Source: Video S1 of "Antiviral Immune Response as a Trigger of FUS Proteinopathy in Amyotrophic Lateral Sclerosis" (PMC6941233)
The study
FUS is a mainly nuclear RNA-binding protein; ALS mutations disturb its nuclear import, so more of it stays in the cytoplasm. The authors use human SH-SY5Y neuroblastoma cells and patient fibroblasts to ask how various stresses, including poly(I:C), a synthetic double-stranded RNA that mimics viral infection, affect mutant FUS.

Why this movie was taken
To follow mutant FUS in living cells over time. Wild-type SH-SY5Y cells were transfected with a plasmid for FUS R522G tagged with GFP (green, the only marker: it reports where the mutant FUS is). After 24 h they were transfected with poly(I:C) and filmed. The authors chose two cells which, they say, already had small cytoplasmic FUS granules. Single panel, confocal, 63x oil objective, one image every 7 min; the printed clock (h:min:s) runs from 0 to about 11 h 33 min. Scale bar 50 µm. There is no nuclear or cell-outline marker.

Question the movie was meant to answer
Does the distribution of mutant FUS in these cells change after poly(I:C) transfection, and if so how and when?

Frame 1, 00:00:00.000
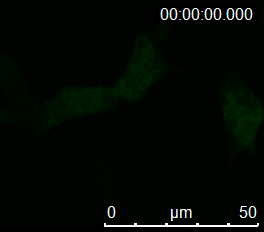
These SH-SY5Y neuroblastoma cells are making FUS R522G-GFP from a transfected plasmid on top of their own untagged wild-type FUS. FUS normally binds RNA in the nucleus, supporting transcription and splicing, and transportin returns it there by gripping its C-terminal nuclear localisation signal. R522G lies in that signal, so imported protein falls short and a cytoplasmic pool builds up. FUS's disordered, prion-like and RGG regions, together with RNA, let that pool condense or join stress granules.

Poly(I:C) now tests this pool. In other cells, cytosolic double-stranded RNA activates PKR, which phosphorylates eIF2α and stalls translation, releasing mRNA that can seed granules; RIG-I-like receptors meanwhile drive interferon signalling.

At the start, mutant FUS is dim and mostly dispersed. In two touching cells it fills the bodies almost evenly, with no nucleus brighter or darker, consistent with protein in both compartments. A third, separate cell differs: a bright core grades into ends that carry only about a fifth of its signal. The core may be nucleus with the cytoplasm around it, or simply the thicker part of the cell; without a nuclear marker this stays open. Fainter neighbours probably carry less plasmid. The small granules the authors describe are barely distinguishable: at most one faint spot, in the upper cell near the contact, rises above the mottling. This is therefore a largely soluble baseline.

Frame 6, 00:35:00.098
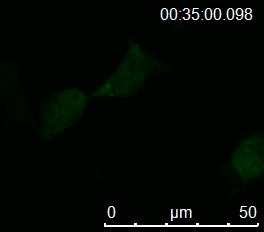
Over this first half hour the cells change shape and move while mutant FUS stays mostly soluble. The two touching cells draw their facing ends in step by step: the lower one shortens from a spindle to an oval, and the upper tapers to a tip still meeting it at a thin point. The separate cell moves roughly 15 µm and rounds up around its bright core, leaving a dim fringe and thin processes. Actomyosin contraction and loss of adhesion probably drive this. It may be ordinary neuroblastoma motility or stress from transfection; without an untreated control the movie cannot say.

In the upper cell, one or two small brighter spots now stand out in the tapered end, a place likely to be cytoplasm. They may be the small granules the authors describe, newly in focus or gathered by the narrowing, rather than new assembly. They are faint and clear only in this last image, so a response to poly(I:C) is not yet shown. In the rounded cell the core brightens a little while the fringe stays at about a fifth of it or less. Greater thickness would do this, but so would mutant FUS held mainly in the nucleus, which would leave this cell a smaller cytoplasmic pool to condense.

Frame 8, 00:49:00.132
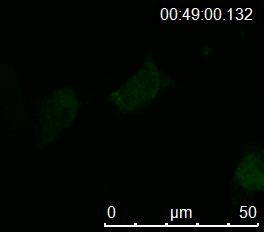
The upper cell pulls back from its neighbour while keeping a small cluster of concentrated mutant FUS at its retracting end. The contact between them stretches into a thread about 7 µm long by 42 min. By 49 min only faint stubs remain, so the thread has either broken or thinned below detection. The upper cell's tapered end is drawn into a blunter body, probably by cortical actomyosin tension as adhesion is lost. FUS need not play any part in this.

The bright spots, blurred at 42 min, are resolved as two at 49 min. Because they persist after the end has blunted, narrowing alone does not explain them, and real cytoplasmic granules are now more likely. They travel with the retracting cytoplasm and neither clearly grow nor multiply, which fits the small granules the authors say were already there. Most mutant FUS stays dispersed, and the lower cell shows no distinct granules; its dimming may be a focus change. No response attributable to poly(I:C) is yet evident.

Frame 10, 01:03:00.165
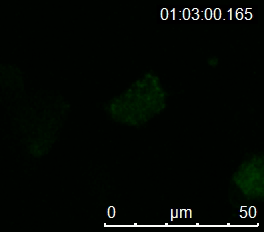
Mutant FUS in the upper cell now looks partly gathered into many small assemblies instead of lying almost evenly through the cell body. At 56 min the cell is only slightly mottled. By 63 min it holds numerous spots, about 1 µm or smaller, mostly along its margin and at the end away from the former contact, over a diffuse pool that remains. The earlier pair at the opposite end is no longer distinct, leaving one brighter patch.

So fast a change would suit condensation of FUS already made rather than new synthesis, perhaps on mRNA freed by PKR-driven translation arrest. That is a guess: nothing here marks stress granules, and a shift of the optical section into granule-rich peripheral cytoplasm could also reveal existing granules. The cell is also becoming more compact as its processes fade. The lower cell broadens and dims, probably by flattening or leaving focus, and the third stays mostly diffuse. Later images must show whether the spots persist.

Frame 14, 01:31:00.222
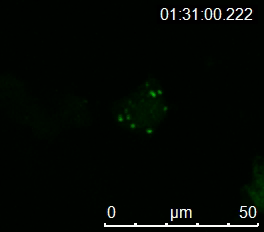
Mutant FUS in the upper cell is condensing into fewer, larger and brighter cytoplasmic granules. The fine spots persist, which makes a passing focus shift a weaker explanation. They gather into marginal patches by 70 to 77 min, and from 84 min stand as compact bodies about 1 to 1.5 µm across, roughly eight to ten by 91 min. By then granules hold about a fifth of the cell's visible mutant FUS, the dispersed level has dropped by a similar fraction, and the total is nearly unchanged from 49 min. FUS already made is therefore being drawn into granules.

This coarsening could come from fusion or from large granules growing at the expense of small ones. Touching or elongated granules suit fusion, but 7 min steps cannot follow individual mergers. The granules surround an off-centre, granule-free zone that keeps an even, dim signal, probably the nucleus with its soluble FUS.

The third cell stays diffuse as it moves partly out of view, so cells differ, perhaps in poly(I:C) uptake or in how much mutant FUS lies in the cytoplasm. The lower cell is now too faint to judge and is probably mostly outside the optical section. The timing could fit a poly(I:C) response, though it is early: in A549 cells given poly(I:C), small RNase L-dependent bodies took 261 min on average and, without RNase L, stress granules took 400 min (PMC7008361). Without a control or granule marker, neither cause nor identity is proven.

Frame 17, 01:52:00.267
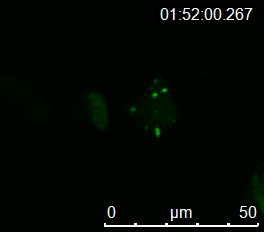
Mutant FUS in the granule-bearing cell stays condensed while its granules move and cluster. The clearest case is at one margin, where separate granules draw together, lie side by side by 105 min and form a single two-lobed body about 2.5 to 3 µm long by 112 min. This supports coalescence as one route to coarsening, though it may be adhesion without true fusion. A liquid droplet would normally round up within seconds to minutes, so a lasting two-lobed shape would suggest stiffer material, but one frame cannot show that.

Clear granules fall from eight to ten to about five, with a few faint ones. Some may have merged, but the fading of one at the opposite margin could equally be dissolution or leaving the optical section.

The neighbour's facing side brightens from 105 min into a smooth oval without granules. It is probably thickened cytoplasm or a nucleus entering focus; 7 to 14 min is short for substantial new synthesis. Only that part of the neighbour is in the section, and a faint small spot at its leading edge from 84 to 105 min could already be a granule. Condensation is therefore clear in one cell, diffuse signal persists in the third, and the neighbour cannot be called granule-free.

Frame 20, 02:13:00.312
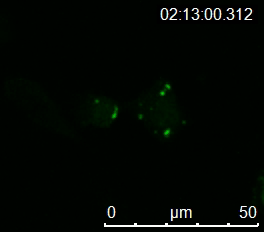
Condensed mutant FUS is now clear in a second cell, the neighbour whose in-focus part was smooth at 112 min. Three blurred patches appear near its margin at 119 min, and sharpen into compact granules by 126 min. By 133 min it has one isolated granule and a body about 4 µm long along the side facing the first cell, probably several granules joined. Granules go from none to about a quarter of its visible mutant FUS as its dispersed signal falls, which suits recruitment of existing FUS. The cell is also coming back into the optical section during these minutes, so part of its condensation may have happened unseen.

Two cells reaching the same state strengthens the case for a shared stress. The second becomes visible about an hour after the first, but because it was largely out of focus for much of that hour, this is an upper limit on the lag. A real lag might reflect differing poly(I:C) uptake or FUS level.

In the first cell, granule number is nearly steady, so coarsening has slowed. Its two-lobed body turns and compacts somewhat but is still elongated after 21 min, and two bright granules stay distinct though close. That suggests slow-relaxing, viscous or gel-like material, or tethered granules. The third cell is too far out of view to judge.

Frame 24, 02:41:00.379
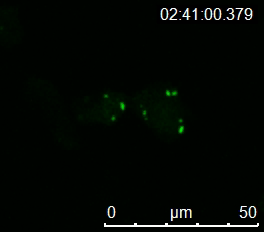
Both cells are now remodelling the mutant FUS granules they have, with little sign of new condensation in the first cell. In the second, the elongated body facing its neighbour reaches about 5 µm at 147 min with a small bead at its tip, then shortens to under 4 µm at 154 and about 3 µm at 161. Joined granules slowly pulling together would do this, as expected of viscous or gel-like material, though tilting out of the optical section would also shorten it. A further granule sharpens on this cell's margin by 154 min and persists, through assembly or entry into focus.

In the first cell, granules shift around the granule-free centre. The close pair reorients yet stays two, about 2 µm apart, and a small granule ends up beside the two-lobed body without merging. Proximity alone therefore does not ensure fusion; cytoskeletal or cell-shape movements probably carry them.

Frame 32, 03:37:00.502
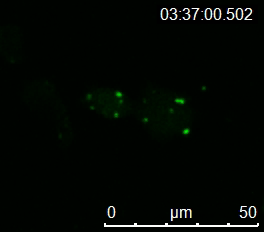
The mutant FUS granules now join, but the products do not round up. In the first cell, the pair that had stayed about 2 µm apart meets by 168 min and forms one bent bar about 3 µm long. It is still elongated at 217 min. A low-viscosity droplet this size should relax much faster, so the granules are probably gel-like or merely stuck together.

In the second cell, smaller granules crowd against the largest by 168 min and touch it at 182, yet separate granules lie beside it at 189 and around the cell margin by 217. Individual identities are uncertain across 7 min steps, but this suggests some contacts are reversible. That cell has also drawn into a compact oval, its granules ringing a smoother centre, probably the nucleus.

Two small spots sharpen outside these cells and persist. One, from 203 min, lies in a faint neighbour and hints that weakly expressing cells can form granules too. The other, from 210 min, lies about 5 µm beyond the first cell where a dim, blurred body had come and gone earlier, so it is probably a granule in an otherwise unseen process.

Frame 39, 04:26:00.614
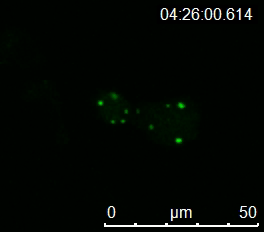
The mutant FUS granules keep rearranging, with no clear new assembly in the two main cells. The outlying granule approaches the first cell's body from 224 min, meets the bent bar by 238 and is part of it by 252, supporting the idea that it lay in an unseen process, now probably retracting. The bar, about 3 µm long at 252 min, is a compact body under 2 µm long one interval later, and about a quarter of its visible signal goes with the length. Loss of signal favours tilting out of the optical section; relaxation alone would keep the signal while rounding the shape. The material may still be gel-like or adherent.

In the second cell, two granules meet by 231 min, stay side by side or touching until 259, then lie about 3 µm apart at 266. Unless another granule has entered focus, this is adhesion without lasting fusion. That cell rounds up further, while the first tapers toward it, carrying a small granule into the taper.

The faint neighbour's spot dims but can be followed at its margin until about 238 min, and dim spots remain elsewhere in that cell. Weakly expressing cells therefore probably do form small granules, although at this signal focus and noise limit the reading.

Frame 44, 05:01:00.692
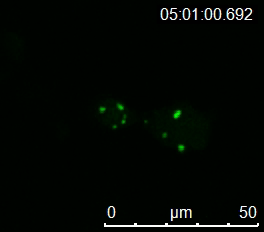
Mutant FUS granules are still coarsening by contact, with no clear new condensation. In the first cell, a small granule about 4 µm from one of the two large bodies closes in at 273 min, touches it by 280 and is no longer separate at 287, leaving four distinct granules. Vanishing into the large body suggests capture rather than dissolution. That body then appears brighter and longer, about 3 µm, and remains elongated at 301 min. The small granule alone seems insufficient for so much lengthening, so the body may also have rotated to show its long side. Either way, an elongated shape lasting at least 14 min again fits viscous, gel-like or merely adherent material.

In the second cell, two granules facing its neighbour draw together but are still resolvable at 301 min, so contact does not guarantee fusion. Changes in its other granules may reflect focus.

The first cell shifts a few micrometres away from its neighbour, its taper thinning around a small granule, probably through ordinary cell movement.

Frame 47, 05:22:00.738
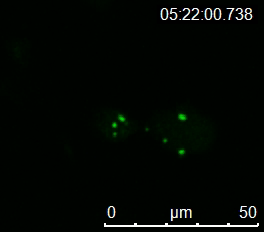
Both cells keep their mutant FUS condensed, and the changes are mainly in where the existing granules lie. In the second cell, the granule farthest from its neighbour moves inward from the margin, closing from about 6 to 3 µm from the large granule, without merging by 322 min. Meanwhile the two granules facing the first cell fade, leaving at most a faint trace, while the lower granule persists. Their loss could be dissolution, but one granule crossing the cell as others vanish at the opposite side would also suit a cell rolling through the optical section. The moving granule now overlies the smoother centre I called the nucleus, so either it lies above or below the nucleus or that identification was wrong.

The first cell keeps four distinct granules. Its large body, about 3 µm long at 301 min, is more compact by 308 and then a short oval tilted the other way. Slow relaxation after capture fits, but changing orientation makes rotation equally plausible.

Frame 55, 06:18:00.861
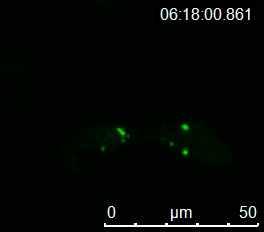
The second cell's mutant FUS coarsens by contact while both cells re-extend. The granule that had crossed toward the large one holds about 3 µm away until 343 min, closes to just over 2 µm by 350, lies end to end with it at 357 and is joined to it by 364, making a bar just over 3 µm long. Still straight and narrow at 378 min, two intervals after joining, the bar again suggests gel-like or merely adhering material, though slow relaxation is not excluded.

Two small granules reappear on the side facing the first cell, faintly from 343 to 350 min and clearly by 357. That favours my rolling-cell reading over dissolution, although new assembly cannot be excluded.

The second cell changes from a compact oval to an elongated form reaching away from its neighbour, and the first extends at its opposite end as its two large bodies draw from about 11 to 8 µm apart. Dim mutant FUS now spans much of the gap between them, probably in thin processes. Earlier rounding was therefore reversible, and these cells remain motile despite their granules. The first cell's taper granule fades, perhaps by leaving focus.

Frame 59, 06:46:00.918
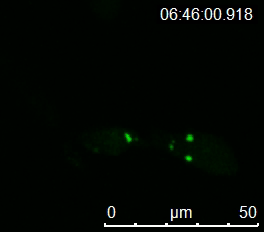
The second cell's joined granule now argues for stiff or merely adherent material. Its mutant FUS bar stays close to 3 µm long and distinctly elongated through 406 min, at least 35 min after it formed, so slow relaxation looks less likely, and its modest final shortening coincides with a turn. Of the two small granules beside it, one disappears by 392 min, through capture or loss of focus. The other is indistinguishable from the bar at 399 min but separate at 406, again suggesting contact without lasting fusion. The granule at the opposite margin fades gradually, through dissolution or movement out of the optical section.

In the first cell, the two large bodies draw from about 8 to under 7 µm apart but do not meet. A faint partner clears beside the taper granule from 385 min and ends about 2 µm from it, probably the taper granule that had faded, now back in focus. No new wave of condensation follows; cell movement is probably bringing existing granules together.

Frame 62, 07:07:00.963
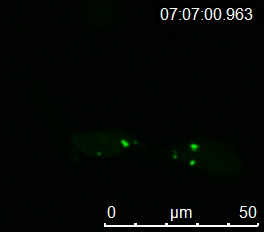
Both cells keep the same mutant FUS granules and mainly rearrange them. In the second cell, the granule at the margin away from its neighbour fades from view by 420 min but is sharp again near the same place at 427. This favours my focus explanation over dissolution, although a new granule forming there cannot be excluded. The bar turns and becomes a shorter wedge, about 2.6 µm long at 413 min and 2.2 to 2.5 by 420 to 427, against more than 3 µm when it formed about an hour ago. Its visible signal falls by little, which favours slow partial compaction over tilting, although tilting may contribute. Material that changes shape this slowly is very viscous or gel-like. The small granule beside it stays separate, 3 to 4 µm away.

In the first cell, the two large bodies continue their slow approach, from just under 7 to about 5 µm apart, and the taper pair remains two. Carriage by changing cell shape fits this better than attraction between granules. The dim cytoplasm between the cells narrows into a thin strand, probably processes being stretched or retracted, and soluble mutant FUS persists in both bodies.

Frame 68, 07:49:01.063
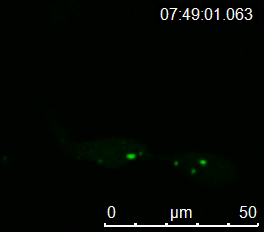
Mutant FUS stays in its existing granules, and only one pair may have coalesced. In the first cell, the two taper granules, resolvable until 441 min, are a single brighter, compact granule from 448 min on. Fusion would explain this, although overlap along the viewing axis, or loss of one from focus, remains possible. The two large bodies in that cell separate to over 6 µm, close to about 3.5 µm by 462 min, then part slightly. My "slow approach" was therefore too simple: movement both ways fits carriage by cytoplasm and cell shape rather than attraction.

In the second cell, the wedge-shaped body looks nearly round at 448 min, about 2 µm across, but is a bar about 2.5 µm long again at 469. This reversal points to rotation of a body that is still elongated, so any compaction is incomplete. The opposite-margin granule again fades and returns, favouring focus over dissolution.

A dim band now reaches the second cell's outer end. The signal steps down sharply where it meets the cell body, so it more likely belongs to a weakly expressing neighbour than to a process of this cell. A thin strand still spans the gap to the first cell.

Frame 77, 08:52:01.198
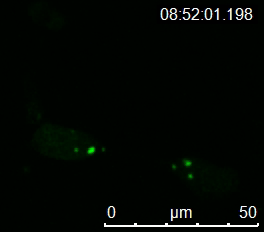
The second cell migrates away from its neighbour, moving its body about 15 µm and carrying its mutant FUS granules at the trailing end. The strand joining the cells clearly spans the gap until 497 min, then thins to a trace that can be followed to 511 to 518 min, and is undetectable at 532. The first cell's taper granule drifts about 4 µm after the departing neighbour until 504 min, then returns as the strand fades. This suggests a tether under tension that was released, though the strand may only have thinned below detection.

Cell shape again seems to move the granules. In the second cell, the opposite-margin granule stays about 10 µm from the bar until 511 min, then closes to 5 µm as the body compacts. In the first cell, three granules gather to about 4 to 6 µm apart. None clearly fuse, and the bar stays 2 to 2.3 µm long, so its compaction has stopped with the body still elongated. The taper granule stays single throughout, strengthening the earlier fusion reading.

The dim band beyond the second cell's front separates from it at 497 min, as expected of a weakly expressing neighbour. It is mostly diffuse but shows a faint spot or two from 525 min, so weak expressors may again form small granules.

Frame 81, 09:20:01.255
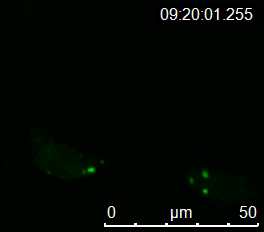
Both cells have most of their visible granular FUS in the same few bodies, and cell movement still accounts for most of their displacement. The first cell moves several micrometres further from its neighbour and carries its three granules along. Its two large bodies part from about 4.5 to nearly 6 µm by 553 min, then lie about 5 µm apart, so the earlier gathering was not a step toward fusion.

In the second cell, the bar remains elongated, a little over 2 µm long, and the small granule at the trailing tip stays 3 to 5 µm away. A dim lobe appears against the bar at 553 min, and by 560 a small granule lies about 2 µm from it. This could be the lobe separating or the opposite-margin granule arriving, which was 6 µm away at 553. A faint spot on the lower margin from 553 min arrived from outside: it lay just beyond the visible edge at 539 and touched it at 546. It is probably a granule in a process too thin to see, now drawn in, rather than new assembly, though it could be a fragment of another cell.

The dim extension beyond this cell's far side broadens into a rounded lobe pressed against the body. It stays dimmer than the body, so it is most likely the adjoining weak expressor rounding up, not a process of this cell.

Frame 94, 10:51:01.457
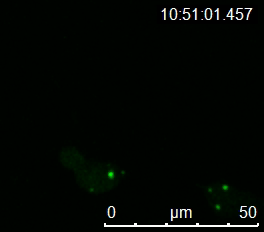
The second cell's large mutant FUS body keeps changing profile without clear relaxation. Its small neighbour, about 2 µm away at 560 min, is gone by 574, through capture or loss of focus. The body turns and stays elongated, 2 to 2.4 µm long, until 616 min, looks shorter at 623, is elongated again at 630, then short at 637 and nearly round at 651. Such back-and-forth changes fit an elongated body seen from different angles better than a droplet rounding up. The lower-margin granule comes and goes, probably with focus.

In the first cell, the three granules crowd to about 2 to 4 µm apart by 602 min, then spread to 5 to 7 µm without fusing, so proximity again does not ensure coalescence.

The dim lobe is confirmed as an adjoining weak expressor: it rounds into a faint, diffuse body about 12 µm wide and stands clear of the second cell at 609 min. The rounded lobe at 651 is different. It grows from the second cell's own tapered end from 637 min and is as bright as the body, so it is probably a bleb-like protrusion filled with soluble FUS and free of granules.

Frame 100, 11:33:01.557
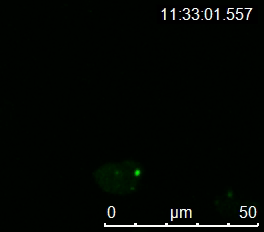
The second cell retracts its lobe and ends the film with its mutant FUS still condensed. The lobe shrinks into the body between 658 and 679 min, while the body and its granules shift about 9 µm back toward the first cell. The large granule alternates almost every frame between a bar about 2.6 µm long (658, 672, 686 min) and a short or nearly round profile. It had not relaxed into a droplet: a rotating, elongated gel-like or adherent body fits better, although it is shorter than when it formed.

A small granule closes on that bar and touches it by 679 min; one lies 3 to 4 µm away at 686 and 5 µm at 693, again suggesting reversible contact. Another near the lost lobe from 665 min is new or newly in focus.

The first cell's granules fade, but its cytoplasm does not brighten, favouring focus loss over dissolution. Overall, condensation began at about an hour in one cell, was clear in a second by 119 to 126 min, then coarsened and persisted. Without a control, poly(I:C) remains a plausible but unproven cause.

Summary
FUS shuttles between nucleus and cytoplasm and binds RNA. R522G weakens its nuclear import signal, leaving cytoplasmic protein that can condense. At 0 h mutant FUS was dim and mostly dispersed in three cells, one of them with a much brighter core. One cell showed two likely granules by 49 min, many fine assemblies at 63 min, and roughly eight to ten compact granules by 91 min. Granules then held about a fifth of its visible FUS while the total hardly changed, so existing FUS was recruited, perhaps after translation arrest triggered by double-stranded RNA, which the movie does not measure. Its neighbour, mostly out of the optical section from about 63 to 98 min, looked smooth where in focus at 112 min and clearly granular by 119 to 133 min.

Both cells then coarsened their FUS into fewer, larger bodies, about 3 µm at most by 5 h, partly by contact. From about 5 h, cell movement mainly rearranged these bodies, apart from one further joining in the second cell at about 6 h. The cells rounded, re-extended and separated, the strand between them disappearing by about 532 min. Granules persisted to 11 h 33 min, although the first cell's had faded, probably through focus loss.

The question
Yes: mutant FUS went from mostly dispersed (0 h) to granular in one cell by 63 to 91 min and in a second by 119 to 133 min. In the 1 h 52 min frame one cell is granular and the visible part of its neighbour smooth. The 5 h 01 min and 7 h 07 min frames show fewer, larger granules, and some remain at 11 h 33 min.

The movie answers how clearly, and when for the first cell; the second cell's start may have been hidden. As a response to poly(I:C) the answer is partial. There is no untreated control, wild-type FUS or stress-granule marker, and only one optical section. An onset near 1 h is early beside A549 cells, where poly(I:C)-induced granules took 261 to 400 min on average (PMC7008361). The pre-existing granules the authors describe were barely distinguishable at 0 h.

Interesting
1. A neighbour's granules became visible about an hour after the first cell's, and a third cell stayed diffuse while in view. That third cell held most of its FUS signal in a bright core, perhaps the nucleus, so a small cytoplasmic pool may have kept it below threshold; poly(I:C) uptake is another guess. Weak expressors also showed faint spots. A nuclear marker, labelled poly(I:C), calibrated FUS-GFP levels and a PKR inhibitor would test this.

2. Granules often touched without lasting fusion. The second cell's bar shortened from over 3 µm to about 2.3 µm within an hour or so of forming, with little loss of signal, then stayed elongated for over 4 h. This suggests gel-like material that relaxes slowly and incompletely. Confidence is moderate, because rotation and focus confuse shape. FRAP and fast three-dimensional imaging at early and late times, with a G3BP1 marker, would test hardening and stress-granule identity.

3. The second cell's dispersed FUS is about as bright at 11 h 33 min as at 5 h 01 min, although its section is nearly twice as large and granules take a smaller share of it (about 40% falling to 20%). This may mean continued synthesis, partial dissolution, or only that more of the cell lies in the section. Confidence is low. Whole-cell volumes and photoconvertible FUS would separate old from new protein; washing out poly(I:C) would test reversibility.

